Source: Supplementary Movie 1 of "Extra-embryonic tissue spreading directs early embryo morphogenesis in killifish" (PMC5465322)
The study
The authors film living embryos of the annual killifish Austrolebias nigripinnis, and use tracking, perturbations and physical modelling to ask how the embryonic deep cell layer (DCL) spreads over the egg beneath an extra-embryonic surface epithelium, the enveloping layer (EVL).

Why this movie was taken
It is part of the basic description of both layers, in an embryo expressing lifeact-GFP (F-actin), with no perturbation mentioned, seen from the animal pole. Left: confocal z-stack maximum projection with inverted look-up table, so stronger signal is darker. Right: matching segmentation, with EVL cells outlined in blue and DCL cells filled in red. It runs from late blastula to 60% epiboly, one image every 10 min. The caption says 18 h (54 to 72 h post-fertilization), but the related figure says 48 to 72 h, and 145 frames at 10 min fit 24 h; the start time is therefore uncertain. No clock is visible. Scale bar 250 µm.

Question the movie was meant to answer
How do the shape and size of EVL cells and the number and positions of DCL cells change over this period, and is there any relation between the two layers?

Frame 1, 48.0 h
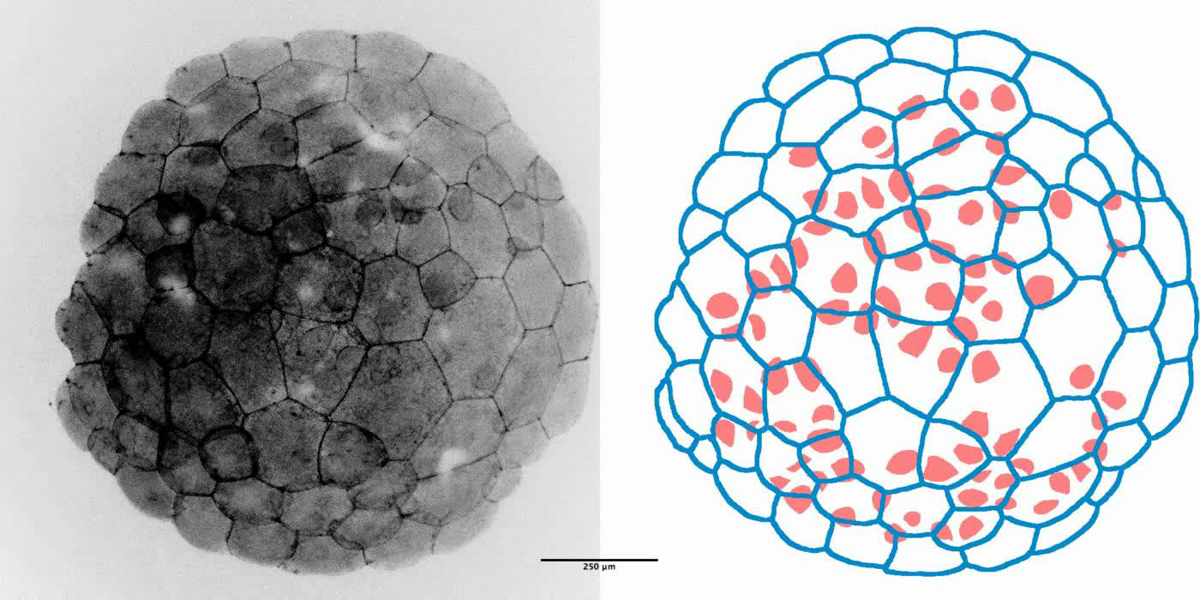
The early killifish embryo is a set of stacked layers on a yolk. Outermost is the EVL, a thin epithelium sealed by junctions. Beneath it, the deep cells, which will form the embryo proper, occupy a narrow space above the yolk syncytial layer, which is not resolved here. In teleost epiboly generally, the syncytial layer's actin machinery pulls the attached EVL margin toward the vegetal pole, stretching the sheet over the yolk. In annual killifish, deep cells are few and disperse as single cells before later gathering to form the axis, so their crawling can be seen apart from axis-forming movements. The movie asks whether their spread is tied to the expanding EVL, which could serve as a moving substrate.

At late blastula, the EVL is already continuous, its polygonal cells outlined by lifeact-labelled cortical F-actin. Cell size is very uneven, from under 100 to roughly 200 µm across, and marginal cells bulge outward. Some small, rounded cells have thick actin borders, perhaps because they are under higher tension or close to division; one frame cannot tell. The segmentation shows some 90 deep cells, each about 50 µm or less, scattered unevenly and largely absent from the outermost EVL ring. Many lie near EVL borders, but with this crowding that could be chance.

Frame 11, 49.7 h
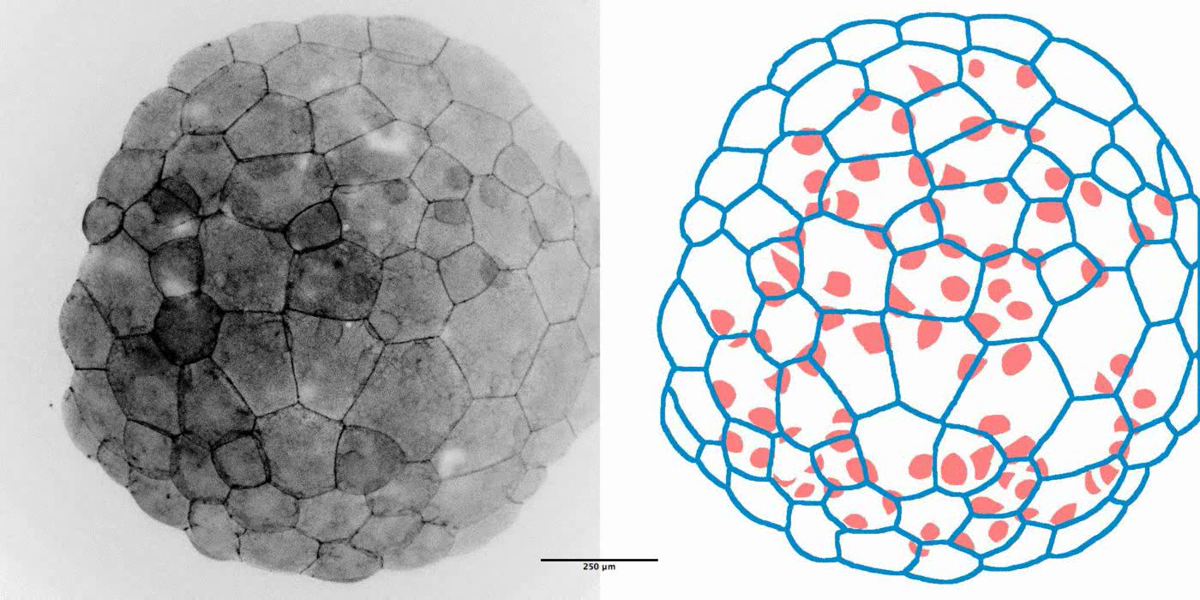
The EVL spreads slowly while single cells pass through brief actin episodes. Arrays of lifeact spots appear for one sampled image each in a marginal cell (48.2 h), the left-hand hexagonal cell (48.7 h), a central cell (48.8 h) and the cell below the hexagon (49.3 h). None of them splits. By 49.7 h the hexagonal cell has shrunk by about a fifth and grown rich in lifeact, so a compact, actin-rich EVL cell is probably contracting rather than about to divide in two. Several nuclei dividing together in one cell is a possible cause of the spots, but no nuclear marker is present. Meanwhile the mosaic of polygons persists, and the embryo's visible disc widens by only about 4%. Lifeact signal falls across the whole sheet, so one cell's fading says little about its own cortex.

Beneath, deep cells proliferate and rearrange. At about 48.5 to 48.8 h, two of them each give way to a pair of smaller cells that the segmentation marks differently, probably as divisions. Others change shape and shift relative to EVL borders that barely move, so crawling is likely. A preference for borders begins to show: 24 of 28 central deep cells lie within about 25 µm of one, against some 65% expected by chance.

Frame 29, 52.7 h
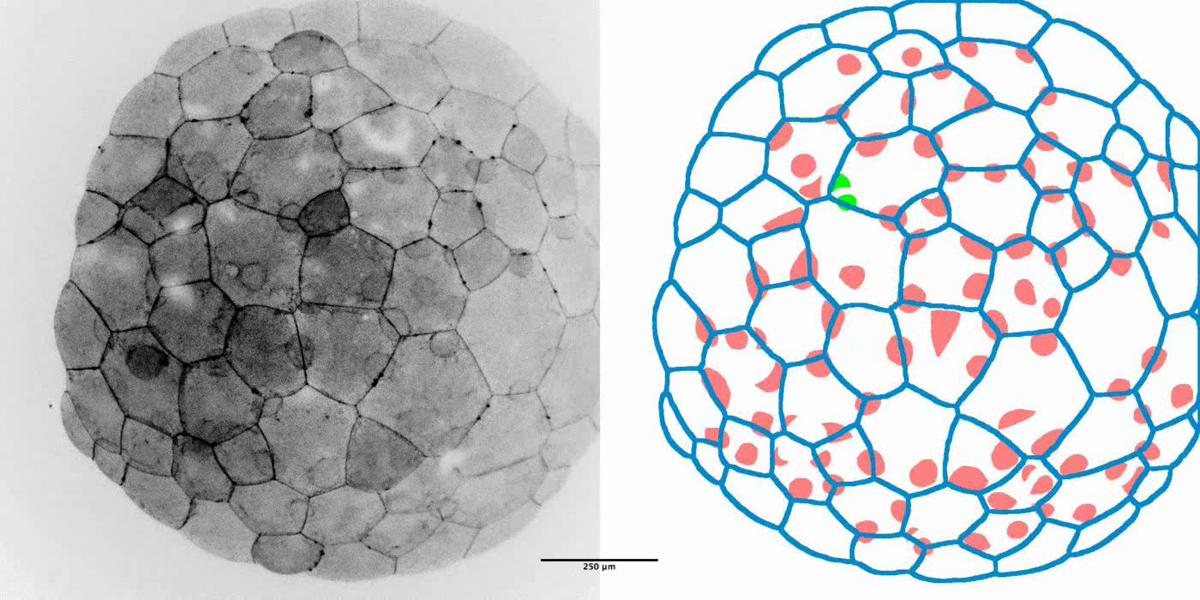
One EVL cell after another goes through an actin episode that ends in contraction, not in splitting. Between 50.2 and 52.3 h at least eight cells show arrays of lifeact spots, about nine of them evenly spaced in one large cell at 50.7 h. Each array is gone 10 min later. The spotted cells that can be followed become compact and richer in lifeact some 65–90 min after their spots; the large cell loses over a third of its area by 52.0 h and has partly relaxed by 52.7 h. Cells that showed spots before 49.7 h contract after the same delay. Such a regular delay suggests a timed sequence, most likely several nuclei dividing together and then a failed cytokinesis, the cause the authors give for similar contractions in a companion movie. A nuclear marker would be needed to show it here. Because some cells shrink while others stretch, the central EVL gains only about 2% in area over these 3 h.

Deep cells still proliferate, with about five marked pairs consistent with divisions, and redistribute beneath this nearly stalled sheet. Nearly all central deep cells (28 of 29) now lie within about 25 µm of an EVL border, against some 64% expected by chance, and some are flattened against it. Crowding alone no longer explains this; adhesion or confinement could.

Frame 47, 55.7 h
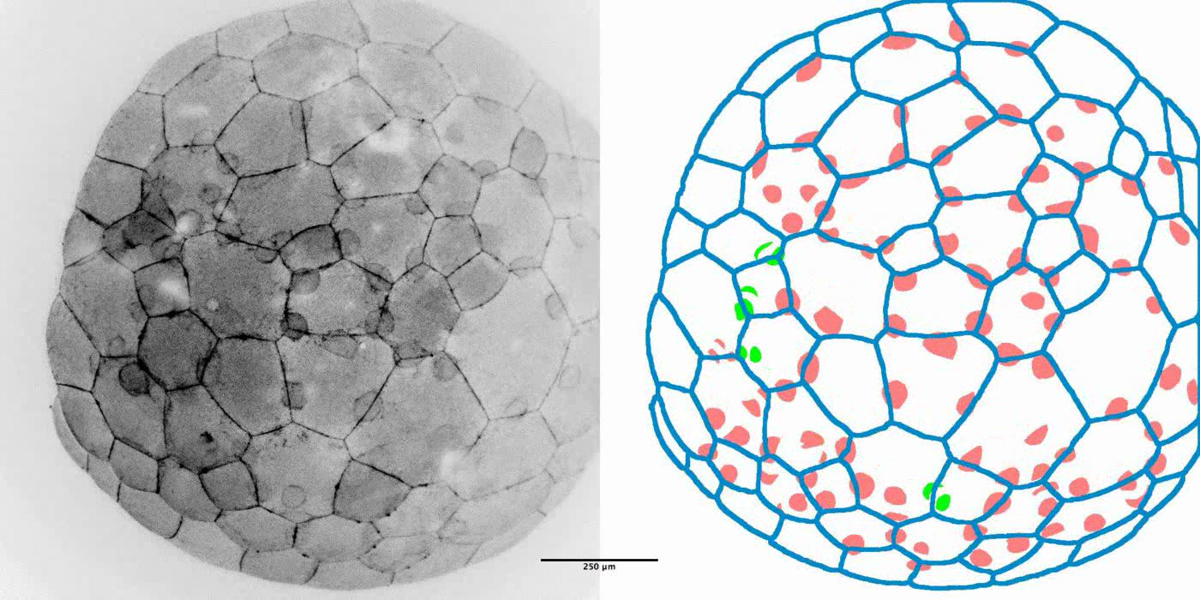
The EVL repeats its spot-then-contract cycle in other cells, and the deep cells beneath follow the moving borders. At 53.7 h, one cell near the centre shows several lifeact spots; they are gone 10 min later. It then shrinks to less than half its area, with a ragged outline and rising lifeact, is smallest near 55.0 h, and has partly relaxed by 55.7 h. Its neighbour is drawn toward it, as expected if junctions transmit the pull. A cell nearer the lower margin that contracts from about 53.3 h had shown its spots at 52.3 h, and one beside it shows spots at 53.0 h and contracts by 54.2 h. All three contractions that I can follow were therefore preceded by spots, roughly an hour or more earlier. Failed cytokinesis after nuclear division would fit, though nuclei are not labelled.

Deep cells at the edges and corners of the central contracting cell stay there as its borders move inward by some 25–30 µm and back out. This is a natural test of the link between the layers, though adhesion and confinement would look alike. Deep cells also divide faster: about sixteen marked pairs appear over these 3 h, roughly half of them after 55 h, with four present at 55.7 h. Nearly all central deep cells flank EVL borders and corners, leaving the central faces of large EVL cells fairly empty.

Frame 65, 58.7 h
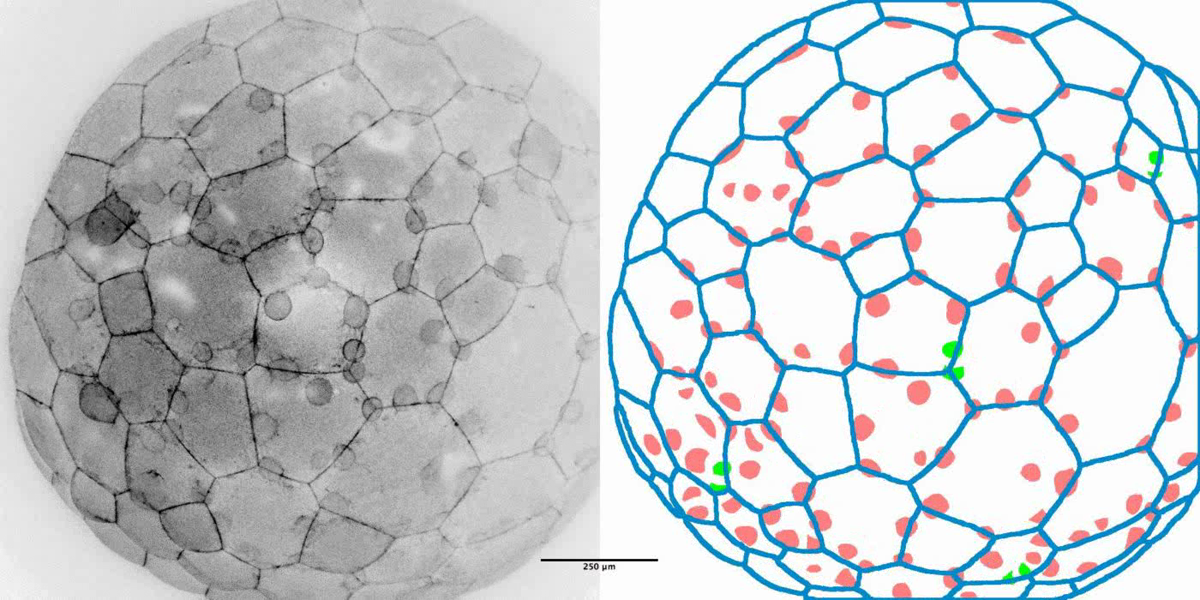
Stretching now dominates the EVL. Eleven central cells together gain roughly 38% in area over 3 h, against about 12% in the previous three, with no EVL division and no new contraction that I can see. Part of this gain is the contracted central cell re-expanding. The left-hand hexagonal cell broadens and trades thick, beaded borders for thinner, straighter ones. Its lifeact fades, but only in step with the whole sheet, as expected if a limited pool of labelled cortex is spread over more area; bleaching could add to this, so lower contractility is not shown. A pale zone that begins within one central cell blurs that cell's upper border too by 58.7 h, so it is probably the embryo's apex leaving the imaged stack rather than loss of actin. In a lower-left EVL cell, a star-shaped lifeact clump lasts more than 3 h, weakening but not vanishing. It sits at the edge of a deep cell faintly visible beneath at 56.2 h, so it probably belongs to that cell's protrusions, not to EVL mitosis.

Deep cells divide at a high rate, with about twenty marked pairs over the interval, including one on a central EVL border. As the EVL faces enlarge, almost all central deep cells (26 of 27) remain near borders and corners, against some 54% expected by chance, so they keep pace with the stretching sheet.

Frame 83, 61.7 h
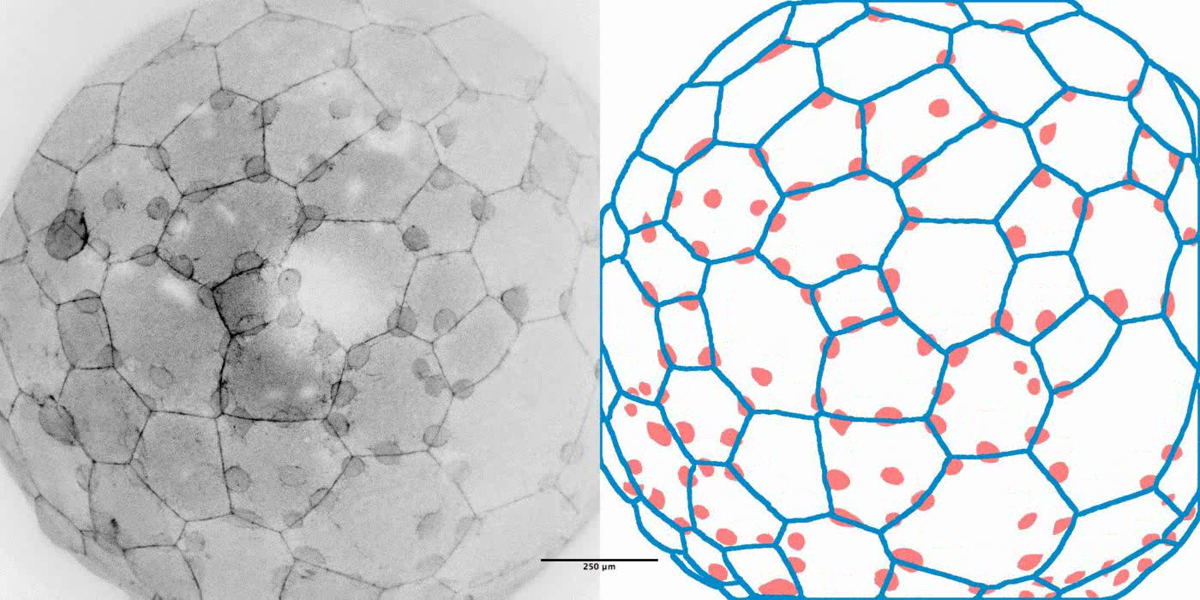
The EVL keeps stretching over the yolk, now drawing in its compact cells too. Cells on opposite sides of the central region have moved roughly another 10–15% apart, with no EVL division visible. The left-hand square cell elongates, its hexagonal neighbour has thinner borders, and the small central quadrilateral gains about a third in area. Diffuse lifeact falls across the whole sheet, which thinning of a stretched cortex or bleaching could explain, so a drop in contractility is not needed. The pale zone stays in place while EVL cells slide through it, and borders fade inside it, so it marks the embryo's apex leaving the stack.

Deep cell division slows. Only about nine marked pairs begin in this interval, falling from about eight per hour before 59 h to one to three per hour, and none starts after 61.0 h. Most central deep cells hug EVL borders as the faces grow: 33 of 35 lie within about 25 µm of one, against roughly half expected by chance. One within the large left face bears spiky, lifeact-rich protrusions near 60.7 h and rounds by 61.7 h, supporting active crawling. The clump in the lower-left EVL cell persists throughout, which fits a deep cell's protrusions better than a brief mitotic event.

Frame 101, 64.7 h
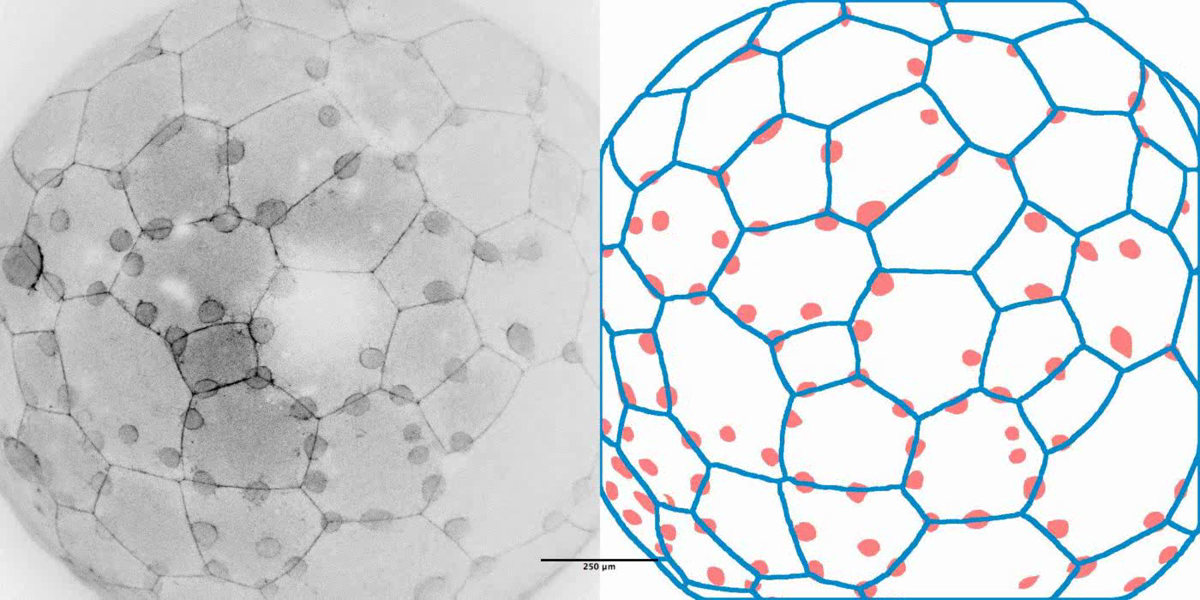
The EVL continues to stretch, and its most lifeact-rich cells now yield with the rest. Central borders lengthen by roughly 10%, again without visible EVL division. The small quadrilateral cell widens in both directions despite strong lifeact, so actin richness alone does not stop a cell from being stretched. Near the embryo's edge, the left-hand square cell elongates markedly as it is carried outward, though slight rolling of the embryo may exaggerate this. Uneven stiffness under a shared pull would fit.

Deep cells are still dividing, which argues that the earlier lull was not a stop: a marked pair appears at 62.7 h beside a corner of the right-hand pentagonal EVL cell, and its daughters then separate. One later lies beneath the central face, probably having crawled there. Most central deep cells remain along borders as these move apart, consistent with the EVL helping to disperse them. The exceptions suggest that attachment is reversible, although adhesion and confinement remain unseparated.

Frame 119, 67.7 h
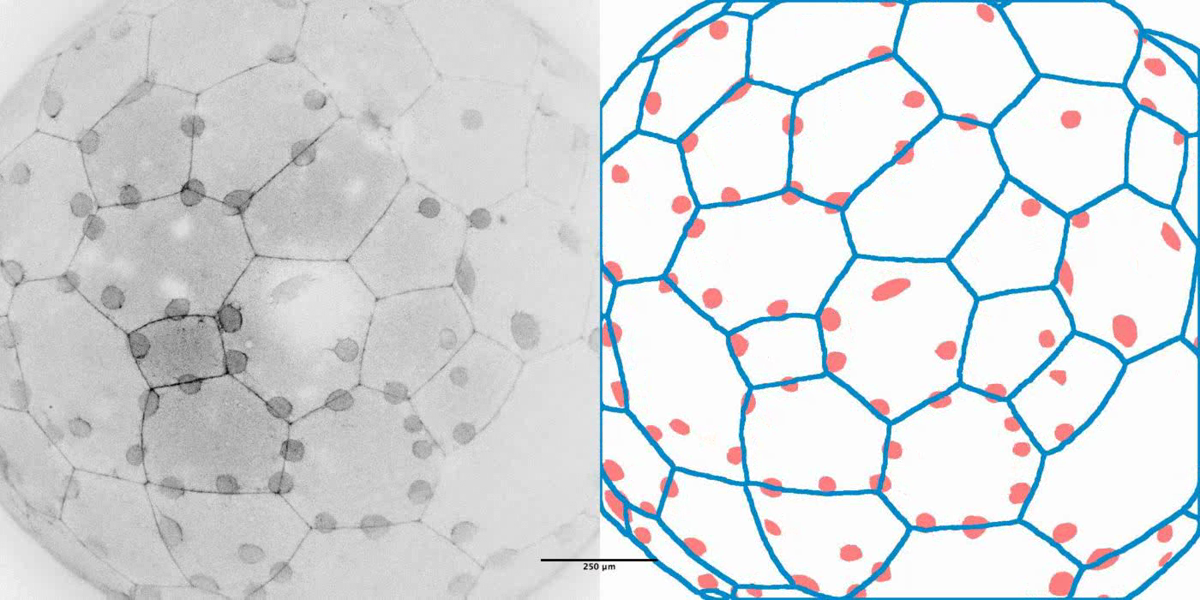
The EVL is still stretching without visible division, but deep cells are now seen leaving its borders. Central EVL cells widen by roughly 10–15%, the small actin-rich quadrilateral among them. The diffuse lifeact in the hexagonal cell above it and in its lower neighbour fades, mostly with the loss seen across the sheet, so it is weak evidence for relaxation.

Most deep cells still travel with the borders, including those ringing the quadrilateral, and about 84% of central ones lie within some 25 µm of a border, twice the share expected by chance. One at the upper-left corner of the large central EVL cell does not: the corner slides away after about 66.3 h, and by 67.7 h the deep cell lies elongated beneath the face, some 100 µm from the corner instead of about 45 µm. Another leaves a corner farther up. Adhesion to EVL junctions is therefore probably reversible, with these cells crawling or anchored to the yolk side.

A deep cell marked as dividing at 65.7 h leaves daughters beneath two neighbouring EVL cells, so a border does not strictly confine them. This modestly favours adhesion over simple confinement. Division is otherwise rare, with about three marked pairs in these 3 h.

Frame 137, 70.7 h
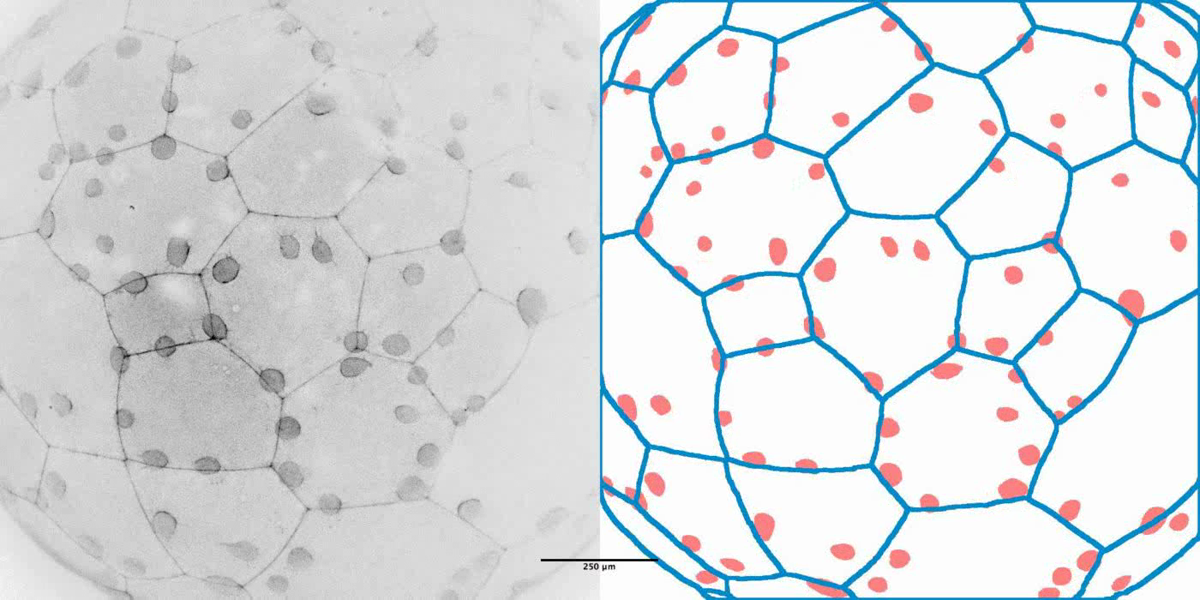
Deep cells pass through a burst of divisions while the EVL keeps stretching without visible division. About a dozen marked pairs appear between 67.8 and 70.2 h, after several hours with only about one per hour, and none is marked at 70.7 h. Loosely aligned cell cycles could explain this. Daughters are visibly smaller, as expected if cells divide without fully regrowing. Beneath the same eleven central EVL cells, deep cells rise from 37 to 50.

The deep cell that left its corner shows the sequence: elongated until 68.5 h, rounded by 68.7 h, divided by 69.7 h. Its daughters then separate beneath the central EVL face, bearing fine lifeact-rich spikes by 70.7 h, probably crawling protrusions. It left before rounding, so mitosis probably did not cause its detachment.

Central EVL cells widen by about 5–10%. Most older deep cells keep to borders, and one slides from the quadrilateral's left corner along its upper edge. Several daughters, however, lie beneath faces, and the share of central deep cells near a border falls from about 84% to 72%, still well above the 38% expected by chance. Division therefore adds cells without immediately restoring border contact.

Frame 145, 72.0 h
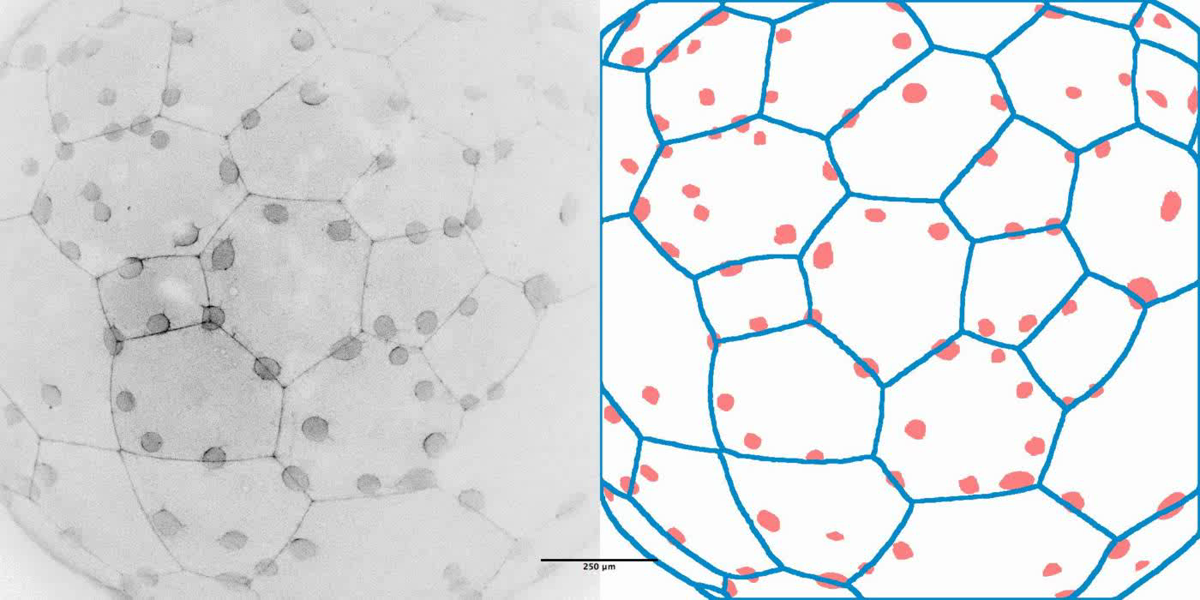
Deep cells are now exchanging places at EVL borders, so contact there looks preferred but temporary. At the lower-right corner of the central EVL cell, one deep cell moves off beneath the right-hand pentagonal cell, while its neighbour moves onto the adjoining border by about 71.3 h and flattens along it. Another, beside the lower hexagonal cell's right border, shifts some 50–60 µm beneath the next face while that border stays put, which points to crawling. The sister cells beneath the central face separate from about 75 to 140 µm, still bearing lifeact-rich spikes, and one nears a border. Reversible adhesion plus protrusive crawling would explain this, though the adhesion molecules are not shown. Only two pairs are marked as dividing (71.2–71.5 h), consistent with the burst having passed.

The EVL stretches just 3–5%, still without visible division. Across the movie, EVL cells enlarge while dividing deep cells disperse beneath them, mostly near their borders. This correlation supports EVL guidance, but without perturbation cannot establish it.

